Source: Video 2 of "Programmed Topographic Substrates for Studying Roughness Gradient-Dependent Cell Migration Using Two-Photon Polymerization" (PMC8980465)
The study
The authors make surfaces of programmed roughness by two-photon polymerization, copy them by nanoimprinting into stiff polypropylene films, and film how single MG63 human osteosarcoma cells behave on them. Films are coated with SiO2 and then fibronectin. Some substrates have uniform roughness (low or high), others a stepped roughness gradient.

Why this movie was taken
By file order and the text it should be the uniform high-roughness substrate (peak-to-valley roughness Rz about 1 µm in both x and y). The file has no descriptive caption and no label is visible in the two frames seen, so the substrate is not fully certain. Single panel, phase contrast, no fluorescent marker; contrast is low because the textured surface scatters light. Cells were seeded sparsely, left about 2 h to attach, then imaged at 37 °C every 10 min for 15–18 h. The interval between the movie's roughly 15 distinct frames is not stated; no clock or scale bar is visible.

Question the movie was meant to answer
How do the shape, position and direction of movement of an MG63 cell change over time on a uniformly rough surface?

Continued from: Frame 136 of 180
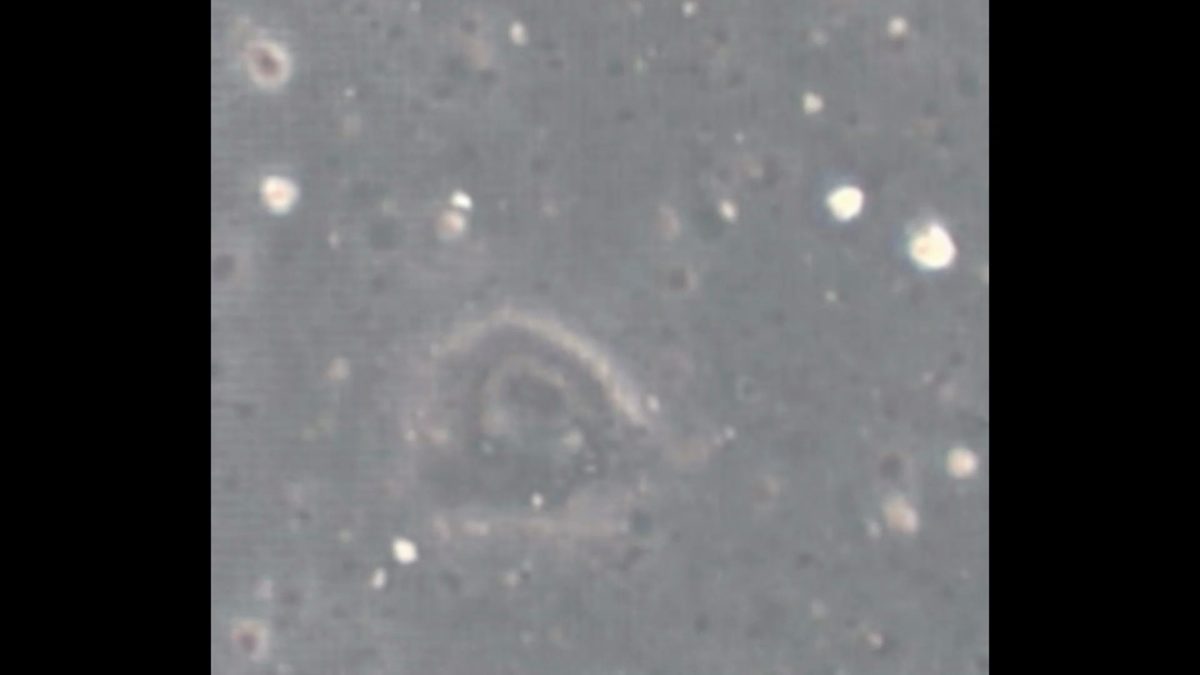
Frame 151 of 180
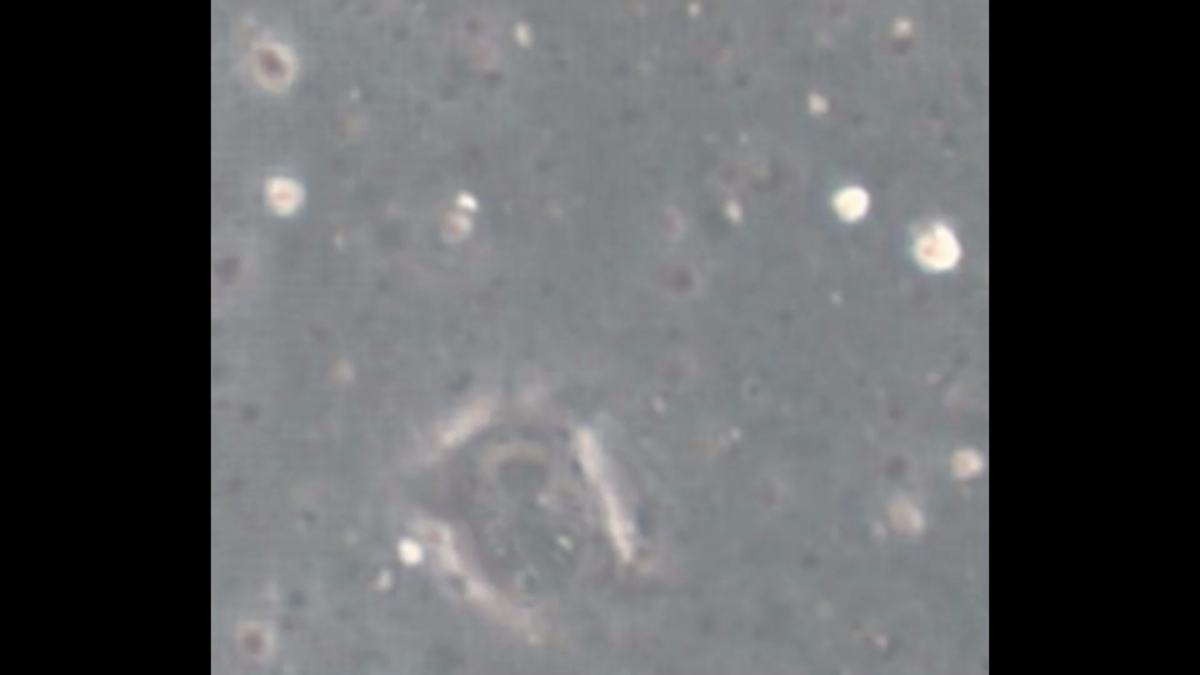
The MG63 cell has completed another full step, front, body and rear together, with its heading bending again so that it now moves directly away from the particle pair. The dark central patch, probably the nucleus, has moved by about a third of the previous cell length relative to substrate particles. The arc-shaped rear has cleared a similar strip of surface, as expected if old adhesions detach while myosin II contracts.

The fan has narrowed into a body with nearly straight, strongly haloed flanks, probably thick margins under tension between adhesions. The cell has spread past its former front edge and over a particle ahead of it. Its leading end between the flanks is open and halo-free, consistent with a thin actin-driven lamella, though its limit is unclear.

A second halo-free corner has opened on one side, and the rear halo is now interrupted. Either could be an early competing protrusion or just a thinned margin. With the neighbour out of view, two large steps in succession show that this surface can permit sustained whole-body travel as well as flips, although the heading drifts.

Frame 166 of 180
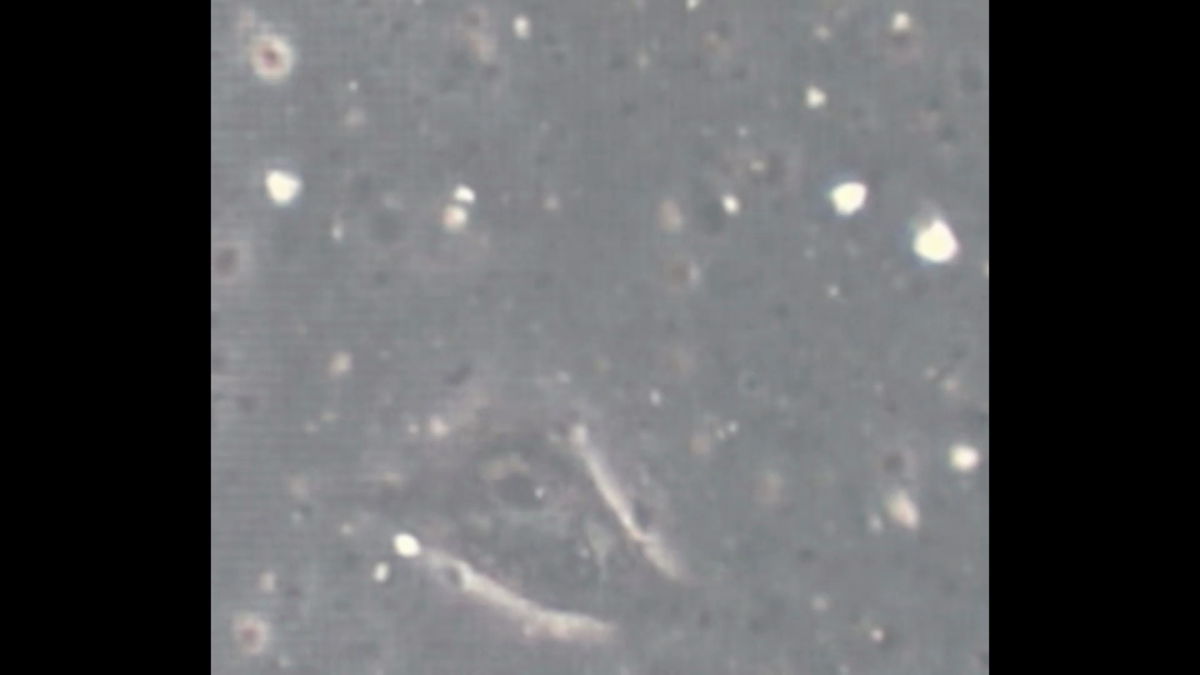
The MG63 cell is spreading at two ends at once, so it is stretching and flattening more than travelling. The two flanks have kept hold of the same surface features near the rear but lengthened toward the old front by roughly a fifth to a quarter of the previous cell length. Between them the open, narrower leading end has kept its direction, probably as an actin-driven lamella. The nuclear patch has followed by less than a tenth, so the body lags behind.

The halo-free corner I flagged last time has developed into a broad second lamella: that flank's rear kink has smoothed and the cell now reaches a bright particle it had stood clear of. The rear halo has almost gone although particles are sharper, so this is probably true thinning rather than blur. The rear is therefore no longer an obvious contractile arc. Pale streaks near the front could be membrane folds or ruffles. Two active ends pulling against each other could explain the slower body, and either could win.

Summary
An MG63 cell probably moves by building actin-driven lamellae at one margin while myosin II retracts another, and integrin adhesions to fibronectin decide what holds. These molecules are inferred, since nothing is labelled. The cell began as a blunt oval (frame 1). It drew in one end by frame 16, reversed slightly at 31 with its contents slipping back, and spread sideways at 46. It then ran toward the neighbour's side by stretching, releasing its rear, and stretching again (61–91). It reversed at 106, swung obliquely from an anchored tail by 121, and released the tail at 136 while its body turned by about a right angle. Another full step followed with a smaller bend in heading (151). By 166 it was flattening with two open ends, while its nuclear patch lagged. The neighbour also extended and retracted, but no contact was seen before it left view by 136. The movie holds only twelve distinct images at an unstated interval, so speeds cannot be given and turns between images would be missed.

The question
The movie answers this partly. The cell changed from oval to teardrop, spindle, fan and bipolar sheet (frames 1, 61, 91, 136, 166). Its axis turned repeatedly, with body-moving reversals at 31 (small) and 106, a sideways spread at 46, and large turns at 121 and 136. Its body ended roughly six-tenths of its original length from its start, after a sampled path between three and four times longer. Only the 61–91 run held its heading; the large steps of 106–151 each took a new one. Movement was therefore intermittent with no lasting direction, as expected without a gradient. The film shows no band seams, unlike the study's two stepped-gradient movies, where the filmed cells crossed several bands; this supports a uniform surface but not its roughness level. A cell on the other unbanded film (Video 1) also changed heading and shape. One cell per film and no scale or clock mean that roughness cannot be credited as the cause.

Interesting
First, a bright granule row beside the probable nucleus lay on the neighbour's side from 16 to 121. It matched the run at 61–91 but not the reversals at 31 and 106 or the turn at 136. It could be a lysosomal or Golgi-associated cluster, or ingested material. Confidence that it predicts direction is very low. Labelling lysosomes, Golgi and centrosome during tracking would test it.

Second, the tail ended at the same dark surface patch from 106 to 121 while the body swung. That patch was there before the cell arrived, faded once the cell reached it, and was gone with the tail by 136, while other dark surface spots remained. The cell may have been tethered to loose material and torn it free, so release need not mean integrin turnover. Confidence is high that the patch vanished, moderate for the tether and low that it steered the turn. Paxillin imaging with a topography map made before and after, or laser cutting of the tail, would test it.

Third, nuclear advance slowed at 166 as a second open end developed between haloed flanks. Competing fronts may stall the body. Confidence is moderate for two-ended spreading and low for a tug-of-war. A Rac activity sensor, traction measurement on a deformable rough replica, or local Rac photoactivation would test it.

